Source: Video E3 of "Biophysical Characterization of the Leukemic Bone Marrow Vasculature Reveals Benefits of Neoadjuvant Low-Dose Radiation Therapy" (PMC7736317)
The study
The authors use time-lapsed multiphoton microscopy of the skull (calvarium) bone marrow in live, anaesthetised mice, with a two-compartment (blood and tissue) model, to study marrow blood vessels in healthy mice, in mice with acute lymphoblastic leukemia, and after low-dose radiation.

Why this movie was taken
It is one of a set of dextran recordings compared between mice. The printed label reads "4Gy Control", which matches the non-leukemic mouse given 4 Gy targeted radiation to the left half of the calvarium and left femur; imaging was 40 to 48 hours later. Fluorescent 150 kDa TRITC dextran is given through an intravenous catheter during acquisition. Grey is presumably dextran; blue is presumably second harmonic signal from bone collagen (colours are not stated for this file). Single panel. The printed clock runs from -00:00:25 to 00:49:46 (h:min:s); time zero is not defined. Scale bar 100 µm.

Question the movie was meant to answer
How is the dextran signal distributed in the irradiated marrow, and how does it change over time?

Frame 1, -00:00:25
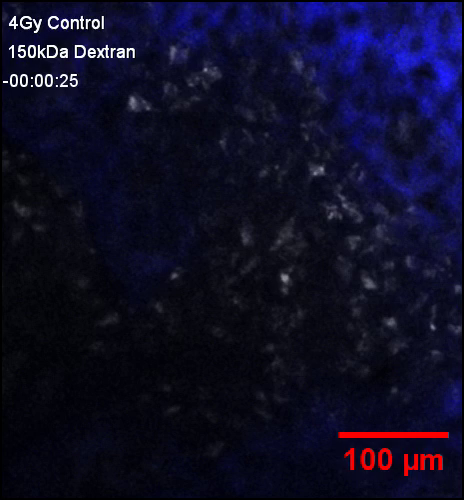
The skull marrow is a soft blood-forming tissue packed into cavities in bone, threaded by arterioles that feed wide, thin-walled sinusoids. The sinusoidal endothelium is the exchange surface: blood cells cross it into the circulation, and plasma macromolecules leak through it more readily than through most capillaries. A 150 kDa dextran, about the mass of an antibody, should first fill the plasma and then reach the tissue at a rate set by blood delivery, wall permeability and surface area, which the two-compartment model tries to separate. Radiation can injure endothelium and deplete marrow cells, so 4 Gy two days earlier may have altered any of these.

At this moment the tracer has probably not arrived, since no vessel is outlined and the marrow between the bone walls is almost dark. Bone collagen, presumably the second harmonic signal, borders the cavity, and the small dark gaps in it are probably osteocyte lacunae. Scattered irregular bodies already glow within the marrow, mostly about 5–10 µm long and a few reaching 15 µm or more. They are cell-sized and separate, which suggests autofluorescent cells or macrophages, perhaps holding debris or tracer from an earlier dose; without a cell marker I cannot tell. Similar bodies glow before injection in the paper's untreated mouse, so radiation is not needed to produce them. They form the background against which new dextran must be judged.

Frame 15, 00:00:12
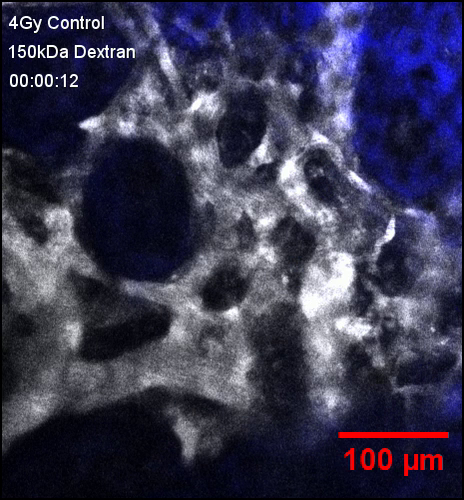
The circulation has now delivered the dextran: blood plasma fills a branching sinusoidal network that was still dark at clock zero, so local filling took no more than about 12 seconds. That speed fits bulk blood flow, and confirms that the tracer had not arrived earlier. Channels up to roughly 50 µm wide join around dark islands, probably cords of blood-forming cells. The largest rounded void already carried faint collagen signal, so it is more likely bone projecting into the marrow. A narrow, straight vessel near the bone could be an arteriole, but flow direction is unresolved.

Many islands keep sharp, dark edges, so most tracer is probably still in plasma. Intermediate haze between channels could be early leakage or vessels slightly out of focus, and uneven brightness among channels may reflect incomplete mixing or depth. The broad sinusoids might reflect radiation-induced dilation or cell loss, but wide sinusoids are normal in marrow, so this mouse alone cannot show it.

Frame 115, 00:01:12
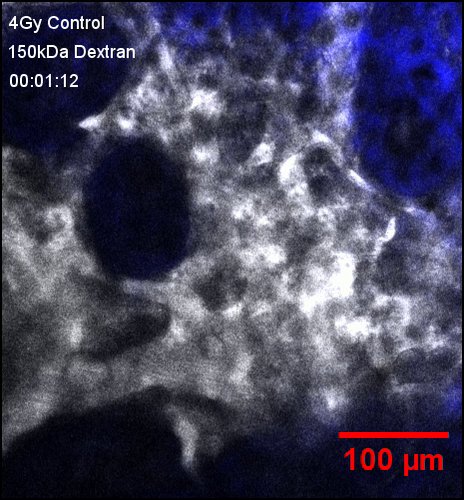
The sinusoids are now leaking dextran into the marrow, and quickly. Islands that were sharply dark at 12 seconds start to haze by about 24 seconds, and by 01:12 the central ones have risen from roughly 15–30% of the signal in neighbouring vessels to about 35–60%. A molecule this size could plausibly diffuse across 20–25 µm of loosely packed tissue in tens of seconds, so these sinusoidal walls add only a modest delay. Small dark spots persist within the filling cords, probably intact cells that exclude dextran while it spreads between them.

Filling is uneven: islands beside the bone and the wedge-shaped one reach only about 20–30% of the vessel signal, perhaps because their local vessels are tighter or the tissue is denser. The large rounded body stays dark, which supports bone rather than marrow. Focus drift is an unlikely explanation, because bone edges hold their positions and collagen signal stays level.

Irradiated endothelium may be unusually permeable. In the paper's untreated mouse, tissue beside vessels gains much less dextran over its first minute, and its islands keep sharp edges. Healthy marrow sinusoids also leak, and these are single mice in different fields, so the comparison favours a radiation effect without proving it.

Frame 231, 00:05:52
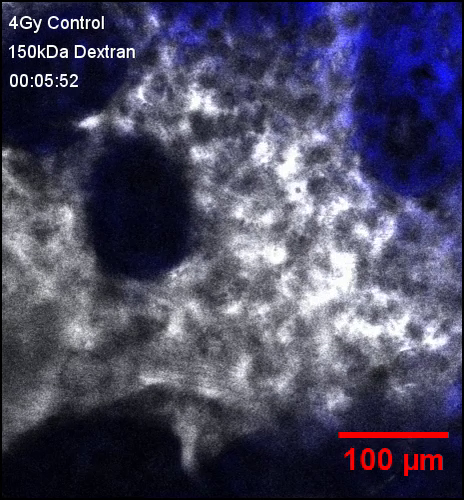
The marrow completes its filling in this interval and then turns over. Tissue dextran peaks at about three to four minutes, at roughly 55% of the signal over the early sinusoids, and then levels off; by 05:52 both are slightly lower. The central islands pass half of their rise at about one minute, while those beside the bone and the wedge take until about 01:10–01:35 and level off later. With plasma and tissue rising no further relative to each other, inward and outward dextran flux across the sinusoidal walls is probably close to balanced. Because cells occupy part of the tissue volume, balance need not mean equal brightness.

The sinusoid network loses its clean outline as the tissue around it brightens, including the narrow vessels along the bone. It breaks into bright patches, most of which lie over vessels filled at 12 seconds, so many are probably plasma still inside sinusoids, with pools just outside them.

What stays dark is now mostly cell-sized. The island beside the bone contains separate dark bodies up to about 20–25 µm across, and similar spots speckle the marrow, consistent with intact cells excluding dextran. From about 05:00 a dark body about 5 µm wide sits within one early sinusoid, perhaps a blood cell pausing there. Bone collagen keeps its pattern and dims by only a few percent, so a focus shift cannot explain the filling.

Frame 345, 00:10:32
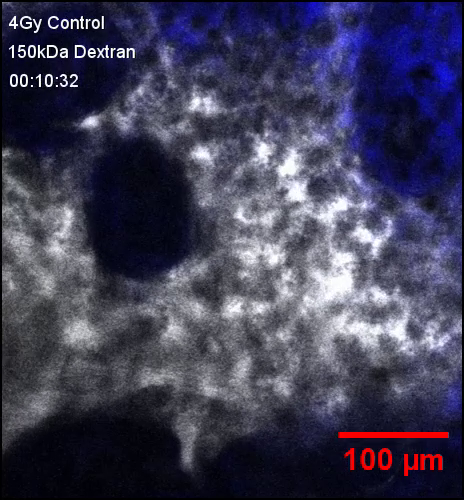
The marrow continues the slow decline in dextran that followed its peak. The haze between the sinusoids and the signal over the early vessel channels fall together by about 10% in nearly five minutes, keeping the same ratio, as expected if tissue exchanges freely with plasma. Plasma dextran may be falling as the tracer spreads through the body or is cleared. However, bone collagen signal also drops by about 7%, and bone collagen does not depend on tracer, so more than half of the dimming may be weaker excitation, poorer light collection or a small depth change. Dye bleaching could add to the remainder.

As the haze thins, dark bodies up to about 20–25 µm across stand out more clearly beside the bright patches, which still fits cells excluding dextran. The patches lie mainly over channels that filled at 12 seconds, so residual plasma is the simplest reading; extracellular pools or macrophages taking up tracer remain possible.

The dark body about 5 µm wide within one early sinusoid shifts slightly, persists past 07:17 and is gone by 08:06. A slow-moving or briefly adherent blood cell would behave this way, although a slight focus change could also hide it.

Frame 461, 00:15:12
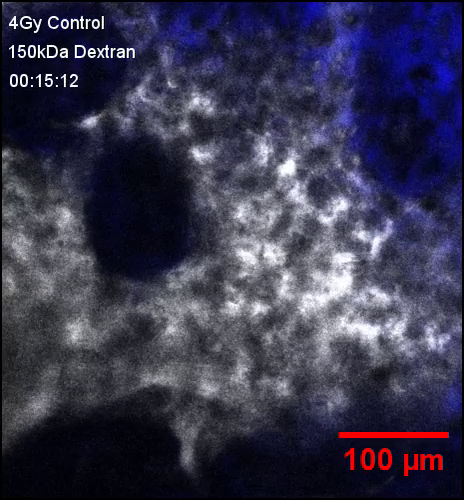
The marrow remains in its slow phase. Over almost five minutes the dextran signal falls by about 11–13% in both the haze and the early vessel channels, while collagen falls by about 6%. Part of the decline is therefore optical and part is probably tracer loss or bleaching. The unchanged ratio between tissue and vessel channels suggests that exchange across the sinusoidal walls stays close to balanced as tracer clears slowly.

The clearer change is at cell scale. Near the bone, a dark body about 25 µm wide gains a sharper outline while the patch beside it dims and narrows between about 11:20 and 12:46. The dark body still excludes dextran. Its size suits a megakaryocyte, a cell about 20 µm across that hardly moves in steady-state marrow (PMC5527048), though a fat cell also fits.

The patch beside it and the largest patch lie over sinusoids that filled at 12 seconds, and the branched patch near the bone includes a narrow early vessel. Their changing shapes might therefore reflect blood cells packing part of the lumen or a change in its width; macrophages, squeezed extracellular pools or a micrometre-scale focus shift remain alternatives.

Short streaks recur at the edge of the largest patch; moving blood cells can produce these in a scanned image, which fits a channel that is still perfused.

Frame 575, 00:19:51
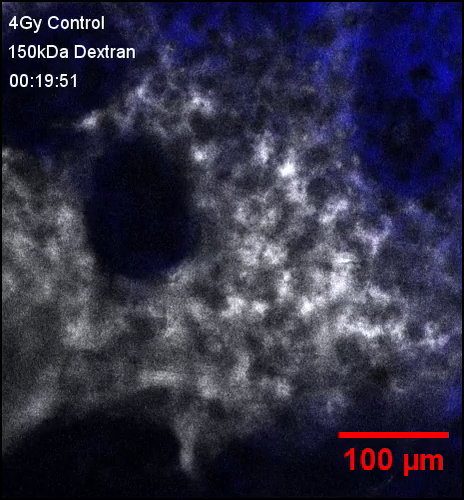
The marrow keeps losing signal, but no clear change in dextran exchange is needed to explain it. Haze and vessel channels both dim by about 15% over these five minutes, somewhat more than before; bone collagen also dims more, by nearly 10%, so the extra fall is probably mainly optical. Tissue and vessel channels keep the same ratio, which still fits tissue tracer following falling plasma dextran, with bleaching possible.

The largest patch changes most. It lies over a wide sinusoid that filled at 12 seconds; it is an arc by 16:00–17:00, and by 19:51 it has broken into a dimmer area with a separate compact spot. Its average brightness relative to the whole marrow barely changes, so signal is redistributed within the channel. Blood cells crowding part of the lumen, or local narrowing, could do this, as could a pool dispersing. The streaks at its edge stay in one spot, which fits a fixed, perfused channel but could also be a scanning artefact.

At about 18:00–18:30 dark bodies about 5 µm wide appear in this patch and in the sinusoid beside the roughly 25 µm body; the second is still faintly visible at 19:51. They may be blood cells moving slowly or sticking to the wall. The rounded bone's outline shifts slightly by 19:03, so a small focus change could contribute to these fine changes. The 25 µm body shows no clear change.

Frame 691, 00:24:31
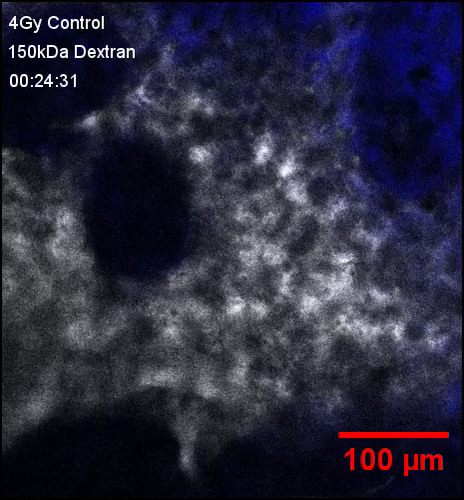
The marrow dims further, and the pattern of loss is uneven. Overall dextran signal falls by about 14%, but bone collagen falls by about 10%, so only a small part of this drop need be tracer loss or bleaching. Locally the differences are larger: the branched patch nearest the bone loses about a quarter of its signal, while a few compact patches, roughly 10–20 µm across, beside and beyond the rounded bone stay bright, and one becomes more compact. A uniform loss of light or uniform bleaching would not give that pattern.

The patches beyond the rounded bone lie over channels that filled at 12 seconds. They may be open plasma spaces left where neighbouring stretches have become crowded with cells or moved out of focus. Tracer held inside macrophages is another possibility, but without a cell marker the movie does not favour it.

Between the central patches, a dark oval body about 20–30 µm across becomes better outlined by 23:42. It lies within an island that was dark at 12 seconds, so thinning haze probably reveals a large cell or cell cluster that has excluded dextran throughout. The rounded bone's edge again changes slightly, so a small focus shift could sharpen both the body and the compact patch. The roughly 25 µm body near the bone still excludes tracer.

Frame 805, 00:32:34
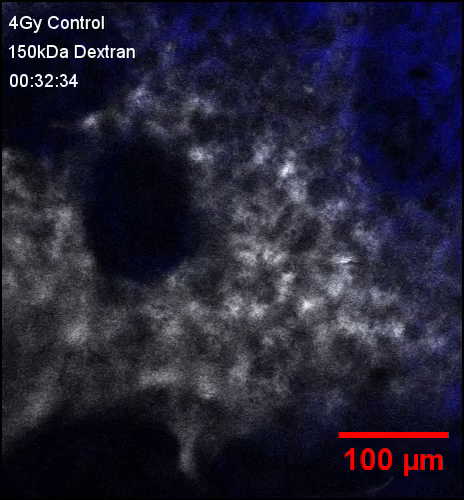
The marrow loses dextran signal steadily through this interval, by about 8% up to 28:16 and a similar amount by 32:34. The frames become about a minute apart after 28:16, but those in between show a gradual fall. Some of it is probably continued tracer loss as plasma dextran falls and tissue dextran returns or drains. Collagen signal along the bone dims too, by about half as much, and bone collagen does not depend on tracer, so reduced excitation, poorer light collection or a small depth change must explain part of it. Tissue and early vessel channels fall nearly in parallel, so no sinusoid stands out again from its surroundings.

The patches beyond the rounded bone do not behave alike. One loses about a quarter of its signal between 28:16 and 29:20 and a third by 30:25, while its close neighbour dims only slightly. Both lie over channels filled at 12 seconds. A sudden local fall could come from blood cells filling that stretch of lumen, from the lumen narrowing, or from a cell or pool moving out of focus; it argues against one common, long-held store of tracer. The large dark oval body and the roughly 25 µm body near the bone still exclude dextran, as intact cells would, so tissue tracer remains mainly between cells.

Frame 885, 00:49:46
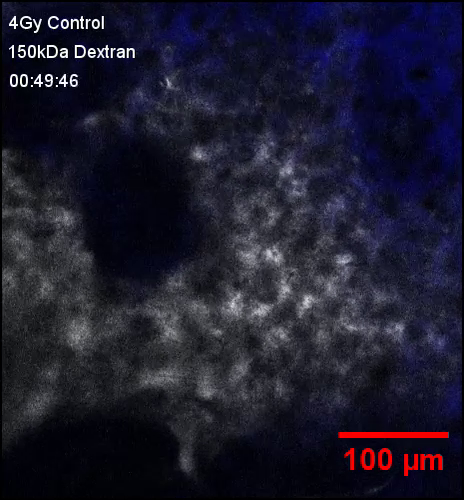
The marrow keeps losing dextran slowly, yet retains much of it almost 50 minutes after a filling phase that took minutes. Early vessel channels lose about 24% in these 17 minutes and the tissue between them about 17%, against about 9% for bone collagen, so a real loss of tracer, bleaching or both is likely here. Tissue stays at roughly 55–60% of the channel signal. A leaky sinusoidal wall should let tissue tracer follow plasma closely, so the slow fall probably reflects slow clearance from blood. No sinusoid regains clear contrast, which argues against tissue emptying well ahead of plasma.

The haze and the branched patches near the bone fade gradually, whereas several compact central patches remain distinct. One, roughly 15 µm across and lying over an early vessel channel, shows a dark centre about 5 µm wide by 46:33. That could be plasma around a blood cell, fluid surrounding a small cell, or tracer inside a macrophage around an unlabelled nucleus.

Among the large excluded bodies, one encircled by patches stays dark. The neighbouring oval blurs at about 40–43 minutes and is dark again from about 44–45 minutes, so it was not lost. A striped spot near the bone appears at 33:38, brightens and persists, perhaps a small perfused vessel coming into the focal plane.

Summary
Marrow sinusoids carry plasma through blood-forming tissue, and their thin walls let large molecules pass. Before tracer arrived (-00:00:25), the marrow held only scattered glowing, cell-sized bodies. Blood flow filled a branching sinusoidal network by 00:00:12. Dextran then leaked into the surrounding cords: central islands hazed from about 00:00:24 and reached about 35–60% of the neighbouring vessel signal by 00:01:12, while islands beside bone lagged. Tissue dextran peaked at three to four minutes, at about 55% of the signal over the early vessel channels. Tracer seems to have spread between cells, because many cell-sized bodies stayed dark.

From about four minutes to 00:49:46, tissue and vessel channels dimmed nearly in parallel, by about 60–65%. Bone collagen signal, which does not depend on tracer, fell by about 43% over the same time, starting at about five minutes. Reduced excitation, poorer light collection or a depth shift therefore explains a large part of the decline. Falling plasma dextran, with return or drainage from tissue, probably explains much of the rest, and bleaching may add to it.

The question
The movie shows clearly how dextran is distributed: first in sinusoids (00:00:12), then throughout the marrow within about four minutes, fastest in the central cords and slower beside bone. Afterwards the pattern is patchy, with tracer between dark cells, brighter patches mainly over the early vessel channels, and exclusion from the rounded body, which is probably bone. Sinusoids do not regain contrast, and tissue stays at about 55–60% of the channel signal, so exchange appears close to balanced.

The paper's untreated mouse, recorded with the same tracer, looks different. Its tissue beside vessels rises from about 17% to 29% of the vessel signal in nearly seven minutes, against 17% to about 41% in under four minutes here by the same measure, and its sinusoids stay outlined beyond 13 minutes. That favours a leakier wall or more accessible tissue space after 4 Gy. In other work, mouse marrow sinusoids were dilated and ruptured 24 hours after total-body irradiation and still dilated on day three (PMC8825582). One mouse and one field per condition, no plasma concentrations and fading illumination mean that this movie alone cannot give permeability or prove that radiation caused the difference.

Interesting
1. Neighbouring islands fill at different speeds: central ones pass half of their rise at about one minute, those beside bone and the wedge at about 01:10–01:35. Local permeability, flow or cell packing could differ; in other work, Nestin-associated marrow vessels leak less than the rest (PMC5598545). I am confident of the lag but not of its cause. Endothelial labels, flow measurements and smaller dextrans in the same field would help separate these.

2. About 60% of the brightest patches at five to 30 minutes lie over vessels filled at 00:00:12, which cover only about a fifth of that area. Many are therefore probably plasma in sinusoids, and their breaking up may reflect cells crowding the lumen. Dark bodies about 5 µm wide linger in these channels at about 05:00–08:00 and 18:00–19:50, and another recording in the set is labelled as showing intravascular cell clumping. Macrophage uptake and extracellular pools remain possible. Blood-cell, endothelial and macrophage labels would test this.

3. Several bodies about 20–30 µm across exclude dextran, including one near bone that is clear at 00:15:12. Megakaryocytes or fat cells could do this; exclusion is fairly clear, identity uncertain. CD41 and lipid labels, with z-stacks in irradiated and unirradiated mice, would identify them and show whether their number changes.

